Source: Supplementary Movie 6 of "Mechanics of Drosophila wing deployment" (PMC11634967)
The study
The authors use imaging, mechanical tests and modelling to examine how adult Drosophila melanogaster deploy their folded wings after emerging from the pupal case.

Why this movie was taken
It places recordings of six individuals side by side, three females in the top row and three males in the bottom row. Flies are wild-type Oregon-R, collected just after eclosion, briefly anaesthetised with CO2, and glued by the dorsal thorax to a thin fibre (120 µm) so that the wings are free to move. The fibre is visible in each panel. Imaging is bright-field, seen from above (dorsal view), in greyscale with no fluorescent marker. The videos are aligned using the moment each fly's wings begin to deploy. Two of the male panels sit inside grey borders. A clock at top left reads 09:51 in the last frame, probably minutes:seconds; the frame interval is not stated. Scale bar 1 mm. The film opens with a title card.

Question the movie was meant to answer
How does the course of wing deployment compare between individual flies, including females and males?

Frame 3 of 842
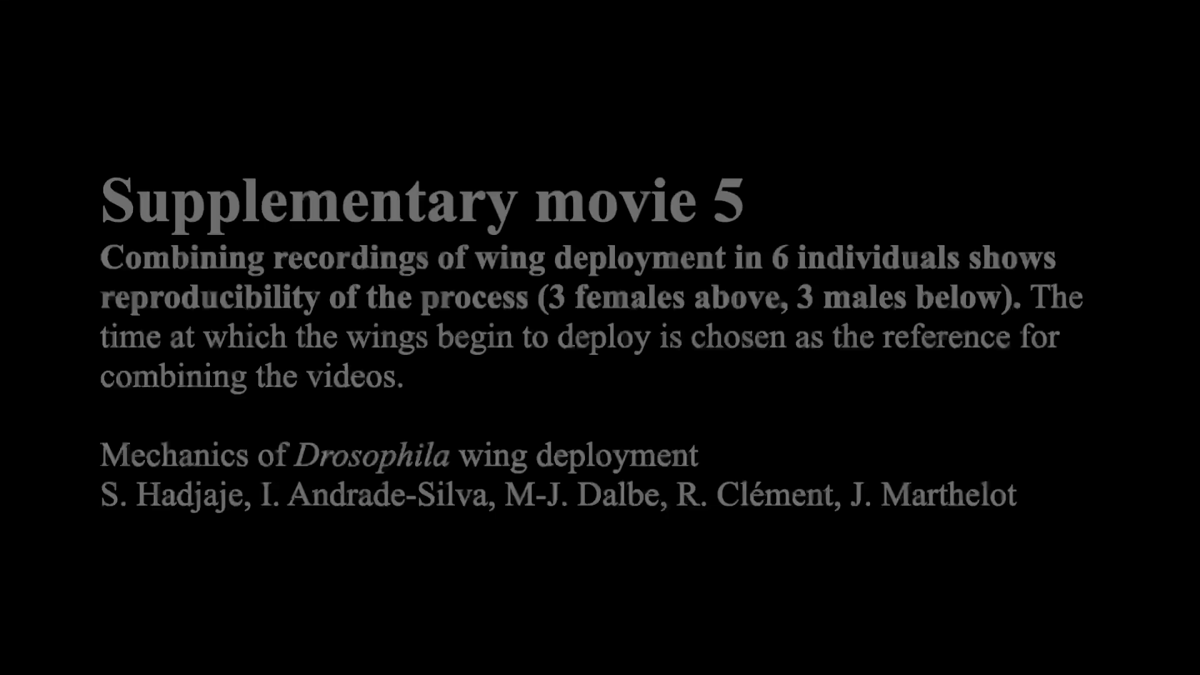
A newly emerged fly turns each compact, folded wing into a flat flight blade by using its body as a hydraulic pump. The wing is a sac of two thin, cuticle-covered epithelial sheets joined by internal attachments and crossed by veins. Work on Drosophila shows that the fly swallows air and contracts its abdominal muscles, raising haemolymph pressure and driving fluid through the thorax into the wings, where the folds open and the sheets stretch. The neurohormone bursicon is needed for this expansion and for the later tanning of the cuticle; afterwards the epithelial cells are lost and the two cuticles bond into a dry blade.

The recordings will test how reproducible this sequence is across three females and three males, whose bodies usually differ in size. Each fly is glued by the thorax, leaving its wings free to open. Because the records are aligned to the start of deployment, they can compare its pace and course, but not how long each fly waits after eclosion before starting.

No fly is visible yet, only the title card, so the state of the wings cannot be read. The card's claim of reproducibility is the authors' conclusion, still to be checked against the animals.

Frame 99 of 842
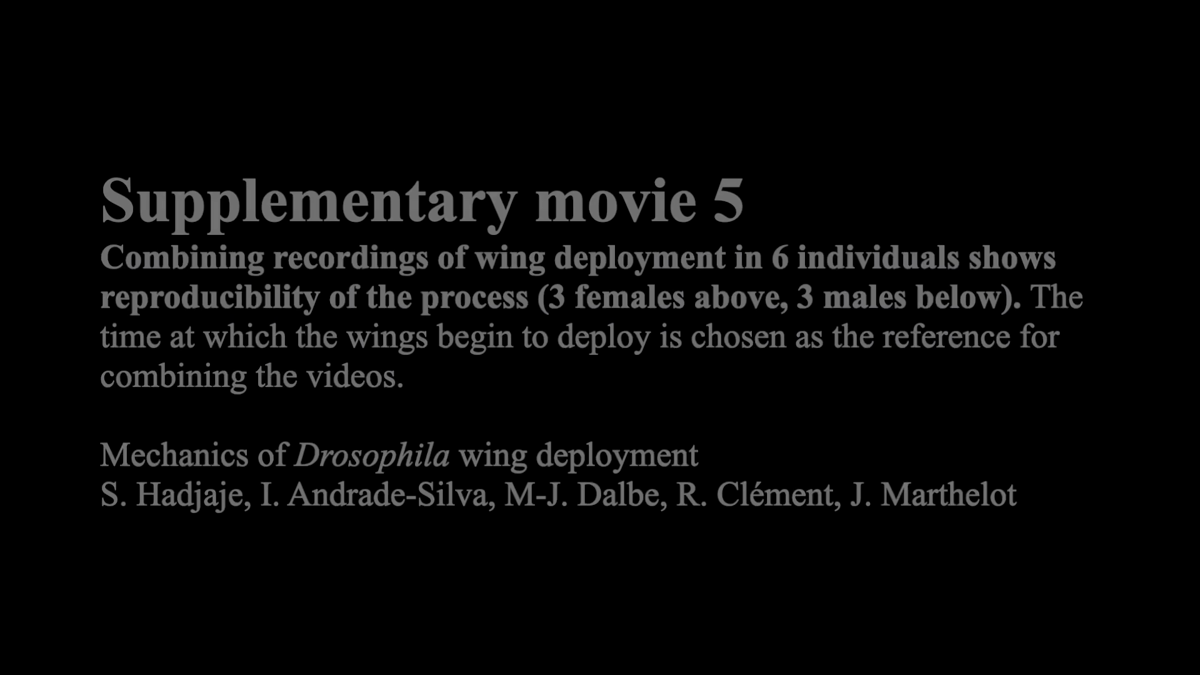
The flies remain unseen, because only the title card has run so far, so this interval holds no evidence about wing pressure, unfolding or differences between the sexes. No biological time can be read from it either, since the recordings and their clock have not begun.

When the animals appear, the most useful comparison will be between the two wings of one fly and between flies. Both wings draw on the same pressurised haemolymph, so if pressure sets the pace, left and right should open nearly together even where individuals differ. A lag confined to one wing would instead suggest a local cause, such as a fold that resists opening or restricted flow at the hinge. Because the authors aligned the records at the start of deployment, a shared onset across the six flies will not in itself count as reproducibility; only what follows can.

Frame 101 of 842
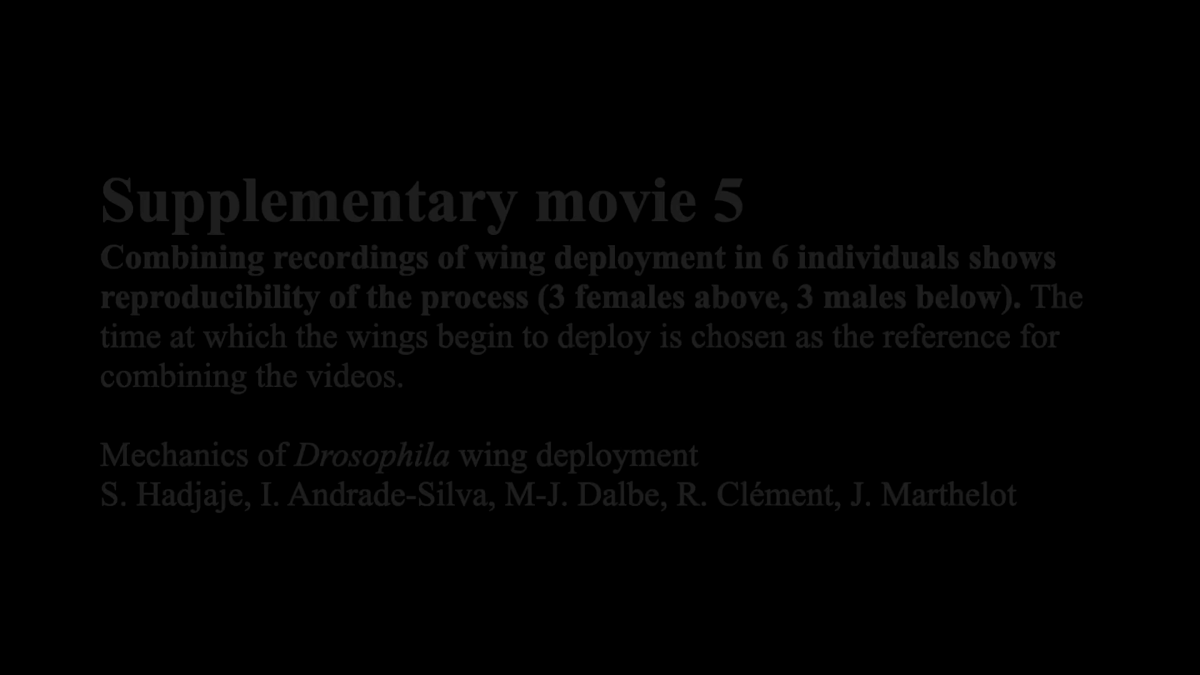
The flies are still out of view, because the title card is only fading out, so this interval says nothing about whether any wing has begun to fill or unfold. The fade belongs to the film's editing, and no biological time has passed on record.

When the animals appear, the first thing to judge is how folded each wing is at the shared starting point. The records are matched by the onset of visible deployment, yet a fly may raise its haemolymph pressure for some time before its folds give way. Flies aligned in this way could therefore differ in abdominal shape or internal pressure at the start, and such differences would probably show up later as differences in how fast the wings spread.

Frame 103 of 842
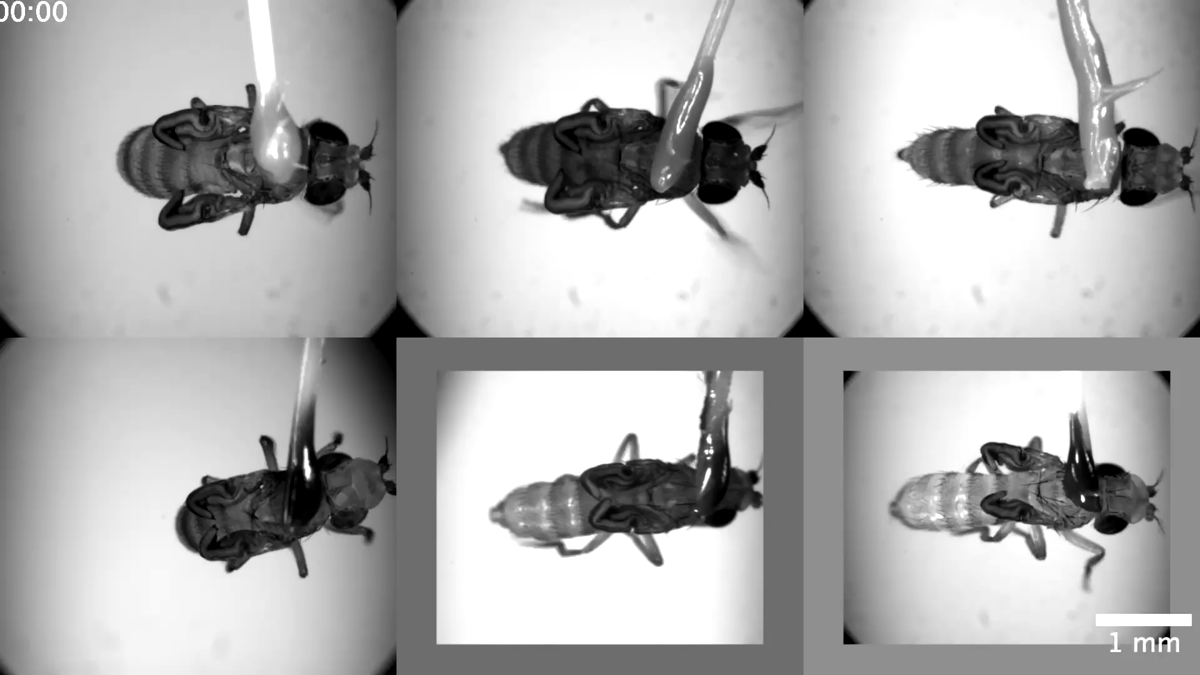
All six flies start with both wings still packed as small, thick pads over the rear thorax and front abdomen, each reaching roughly a millimetre or less behind the hinge. The blade is doubled over on itself, with a rounded bend at its far end and creases between. Stacked layers of cuticle and epithelium probably make it look dark, because light must cross several sheets. At clock 00:00 no wing has visibly spread, so deployment begins from a similar folded state in both sexes.

The bodies vary more than the wings. Two males have long, pale abdomens with segments drawn apart, while the third male's is short and mostly hidden behind its wings; the females' range from broad to tapered. Air filling, muscle contraction or posture could each do this, so abdominal shape alone cannot reveal internal pressure. The front of the head is a better clue: newly emerged flies have a sac there, the ptilinum, which haemolymph pressure pushes out. The first and third males' heads already bulge, whereas the first two females' are flat, so flies aligned by their wings probably differ in pressure at the start.

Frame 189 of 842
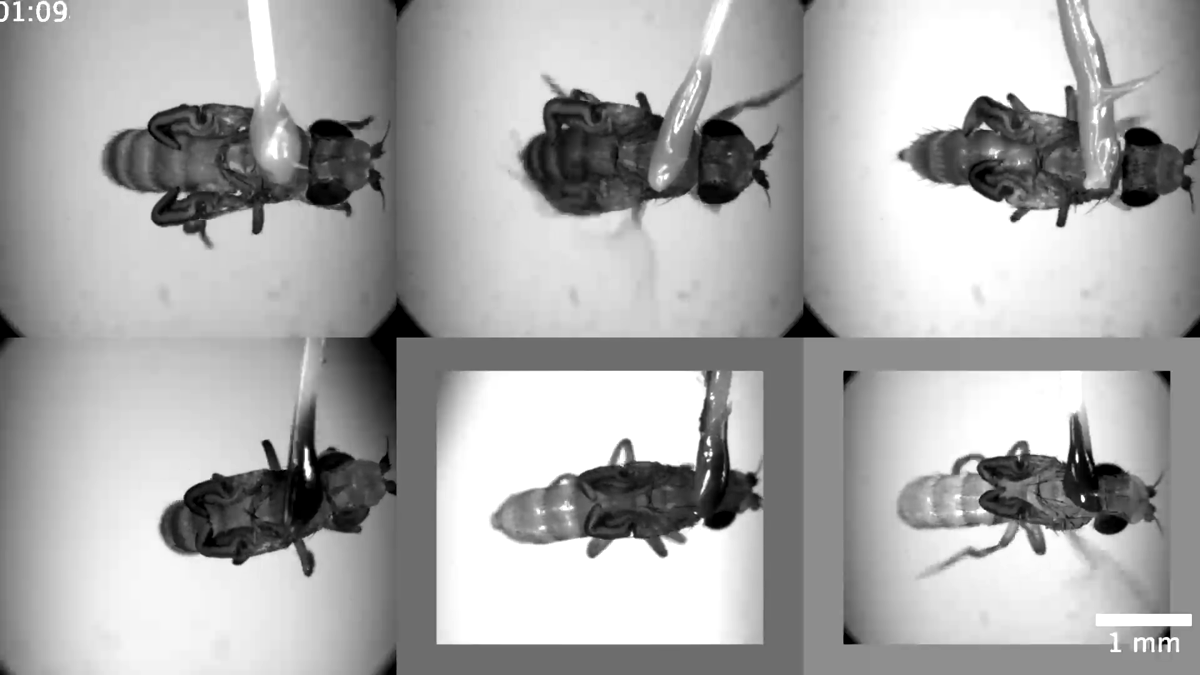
Over the first 69 seconds, all six flies move their abdomens and legs while their wings stay folded as short, doubled pads, so any rise in internal pressure has not yet produced lasting expansion. Pressure is probably rising in the first two females, whose flat heads begin to bulge slightly between the eyes. The middle female's abdomen is the most mobile: it tapers out behind the wings by 00:24, is drawn almost out of sight by 00:58, then reappears. The first female and the first male also lengthen and shorten theirs. Such movements could help shift air and haemolymph, but bending and general struggling would look similar, and their reversal within seconds confirms that a single abdominal shape is a poor pressure gauge.

The middle and third females' wing pads shift and bend unevenly, showing that the folded blade is pliable. Hind legs reaching back or the moving abdomen probably push them, since the wing gains no clear area. Clock zero therefore seems to precede obvious spreading, and no sex difference can yet be judged.

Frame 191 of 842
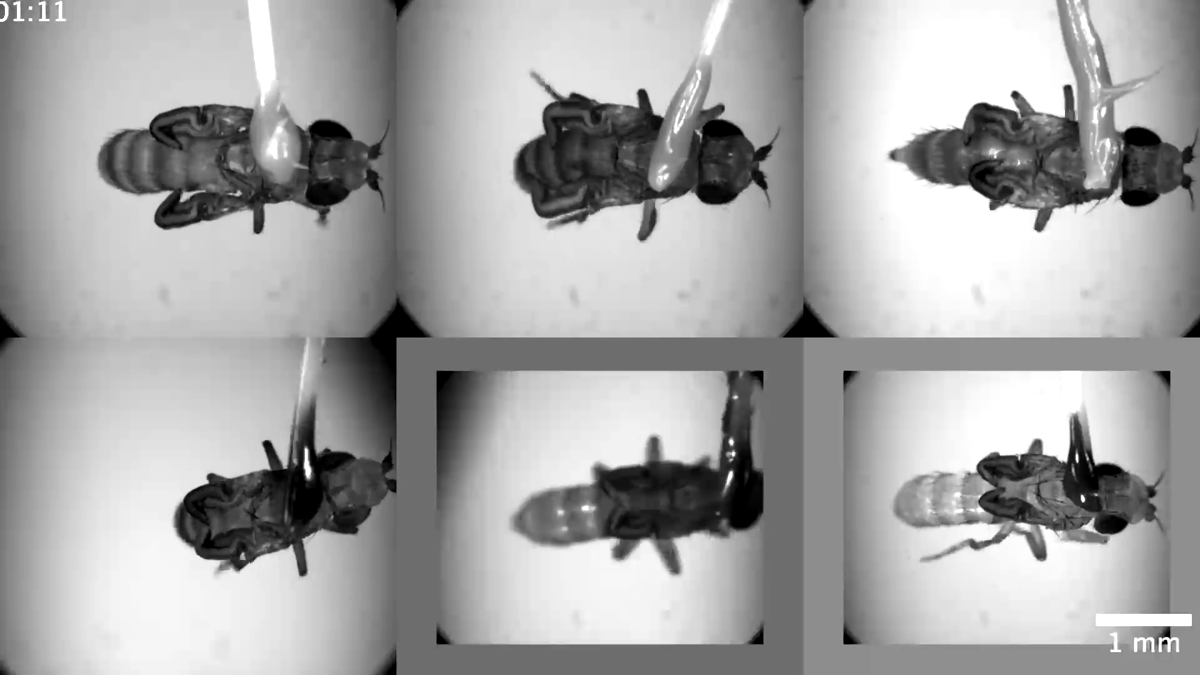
All six flies still hold their wings as folded pads, so two more seconds of movement bring no lasting expansion. The abdomens are not moving in step: the first male's draws in until little shows behind his wings, while the third female's reaches slightly farther back. Muscles pulling the segments together could raise haemolymph pressure, but bending the abdomen downward would also shorten it in this view. The third female's wing pads change their bend again without clearly gaining area, and legs lie close by, so pushing by legs or body remains as likely as filling.

The middle male seems to jump forward and lose his sharp wing creases, but his fibre moves with him as focus and lighting change, so this is probably the recording being readjusted. His wings remain compact, and their blurred folds should not be read as the blade smoothing under pressure.

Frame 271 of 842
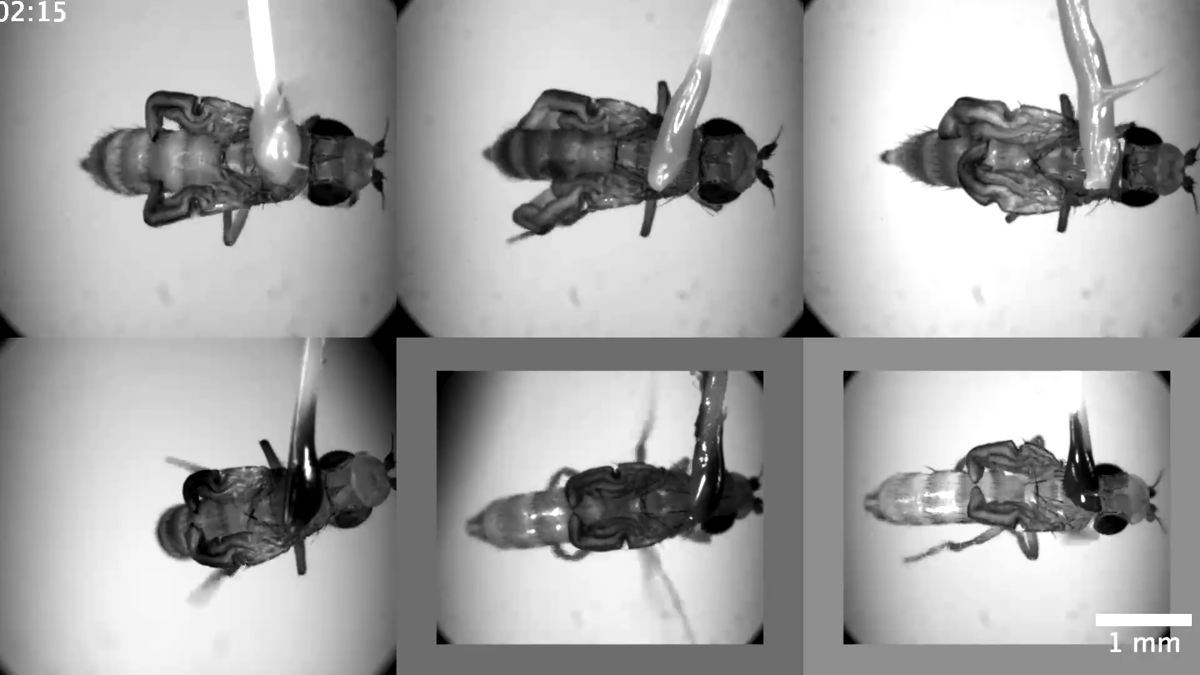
The flies are probably building pressure towards deployment, and the folded wings begin to loosen slowly in both sexes, though no blade has opened. The first female's bent ends turn from sharp forward hooks to right angles between about 01:36 and 02:08, and those of the first and third males unbend in the same way. In the middle female the right pad swings off the abdomen from about 01:46 and shows a paler, less tightly stacked surface, then the left end unbends between 02:05 and 02:15. The third female's pads look fuller and their bends broader. Fluid entering the folded sheets could do this, but a hind leg lies along the middle female's right pad for much of the time and another sweeps her left at 02:05, so a push may contribute.

The first two females' heads bulge more by 02:15, which supports rising pressure. The middle female's abdomen, drawn in near 01:24 and again briefly at 02:05 to 02:08, is otherwise extended, and most other flies now have pointed tips. The middle male's wings remain compact, their creases sharp again after the blur of defocus. No sex difference stands out.

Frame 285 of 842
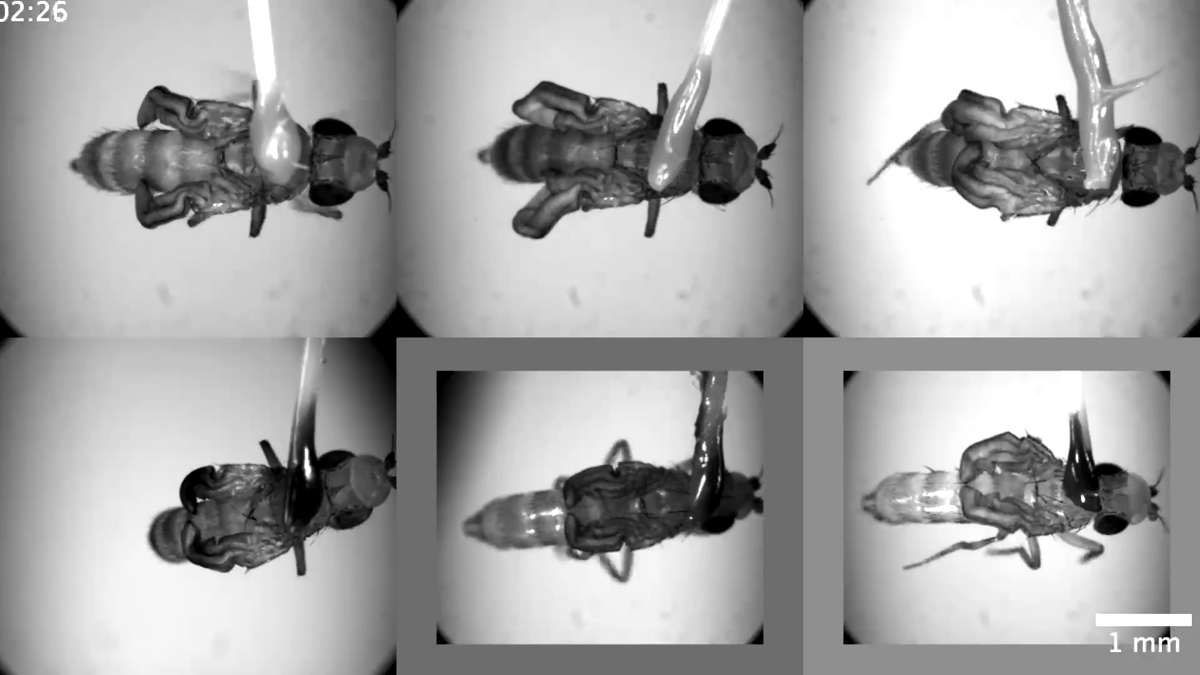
The wings of the first two females now yield further at their folds, probably as haemolymph pressure overcomes the folds' resistance to bending. In the middle female, the right pad stays out after the hind leg leaves it, and the left, already unbending, is splayed to match by 02:20. This favours internal filling over a leg push alone, although leg sweeps may still help free the pads.

In the first female, both pads lose their inward bend between 02:20 and 02:23, turning their ends more rearward and exposing a broader surface. Her abdomen is drawn in at 02:23, then lengthens again while the wings keep their new shape. A muscle contraction that drives fluid forward could explain this. A hind leg sweeps past her right side then, but the matching change on the left suggests a shared pressure source.

The third male's pads broaden modestly, while the first and middle males' wings remain compact. Individuals therefore differ in pace, with no clear sex difference yet.

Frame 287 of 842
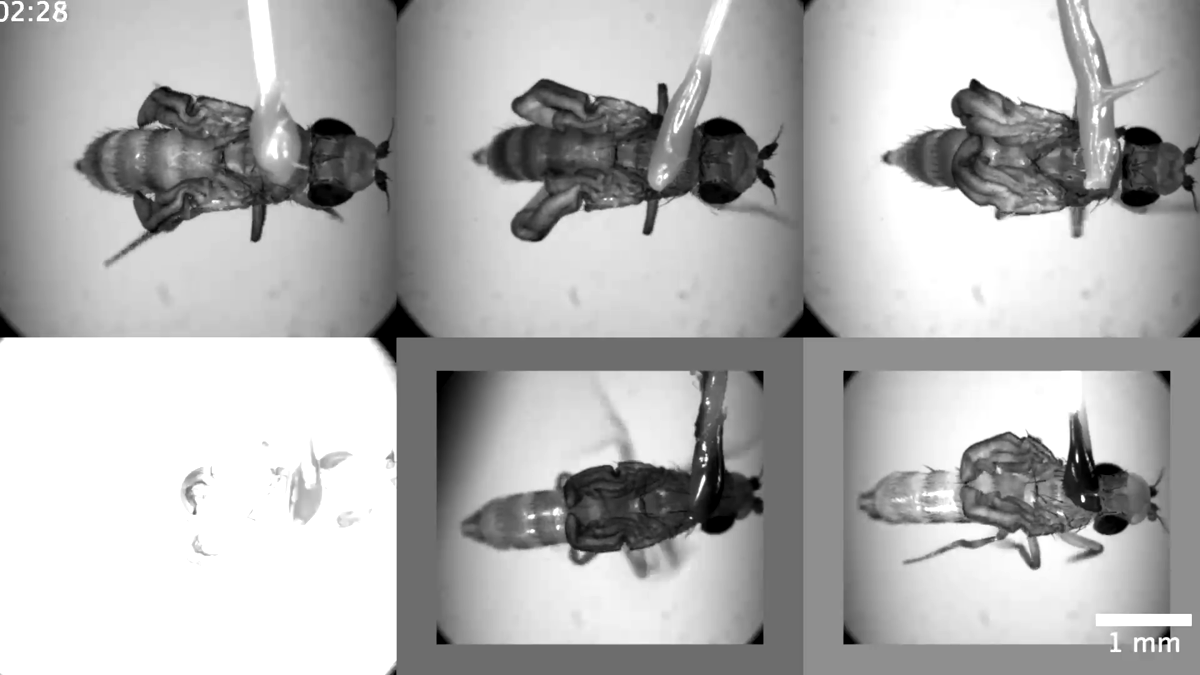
In the third female, the left wing pad comes free of the abdomen and its folded end turns outward, while the right pad stays hooked across her back. A hind leg lay against the left pad at 02:26 and is gone from there by 02:28, so a leg sweep probably released or pushed it. Both wings are thought to draw on the same pressurised haemolymph, so a change on one side points to a local trigger. Pressure inside the pad may still help hold it out, which will only be clear if it stays there and its folds open further.

The first female's right pad also swings off her abdomen within these two seconds, just as a hind leg reaches back along it, while her left pad hardly changes; a leg push is again the likely trigger. The middle female keeps the looser wing posture she had gained. The middle and third males' wings remain compact. The first male is washed out by a sudden rise in illumination, so his wings cannot be judged here, and their apparent disappearance is not deployment.

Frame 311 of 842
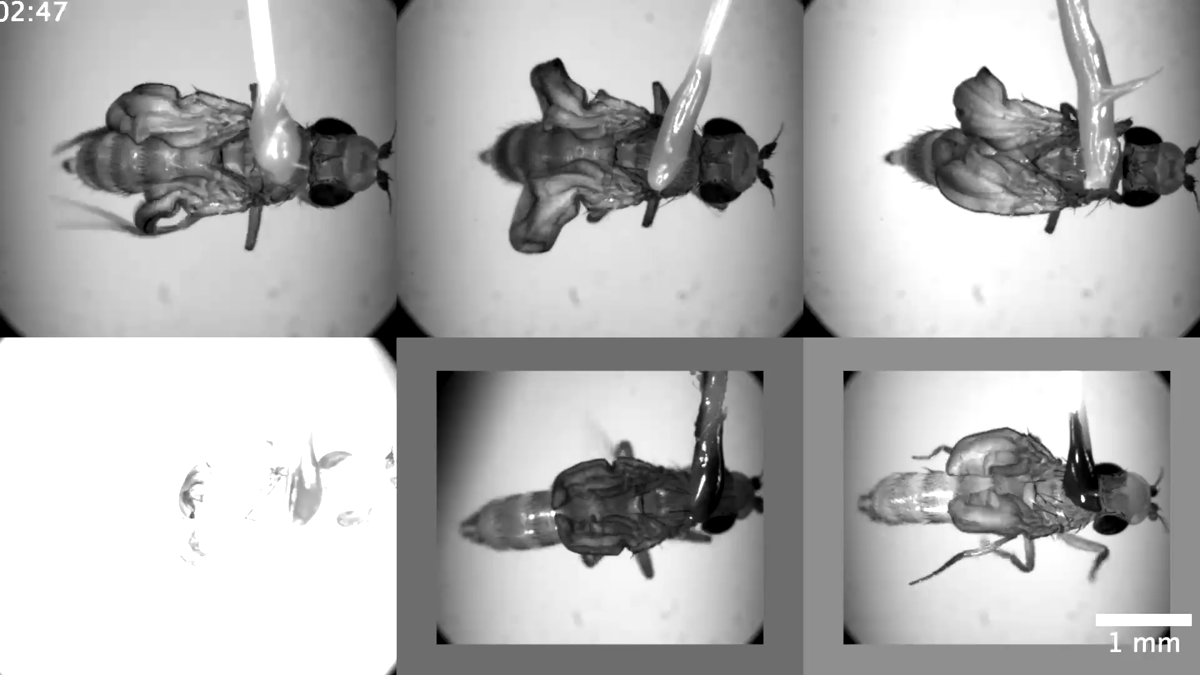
Haemolymph is now probably inflating the wings faster than the folds can resist, and deployment spreads to at least four flies. In the third female, the left pad stays out and broadens after the leg has gone, while the right loses its sharp bends and becomes a smooth, rounded pad over the abdomen, most abruptly near 02:39. The leg may have released the left wing, but this lasting gain on both sides points to shared internal pressure. The middle female's wings lengthen and swing sideways, their ends still doubled.

The first female is lopsided: between 02:45 and 02:47 her left wing abruptly swells and turns paler, as fewer or thinner layers would, while the right stays curled. Hind legs blur behind both wings at that moment, the right one looping round the curled pad. A sweep could therefore have released the left fold, and the leg or the fold itself may hold back the right.

The third male's pads also smooth and brighten together by 02:47. The middle male's widen only slightly and stay creased, so males differ too; the first male remains unreadable through overexposure.

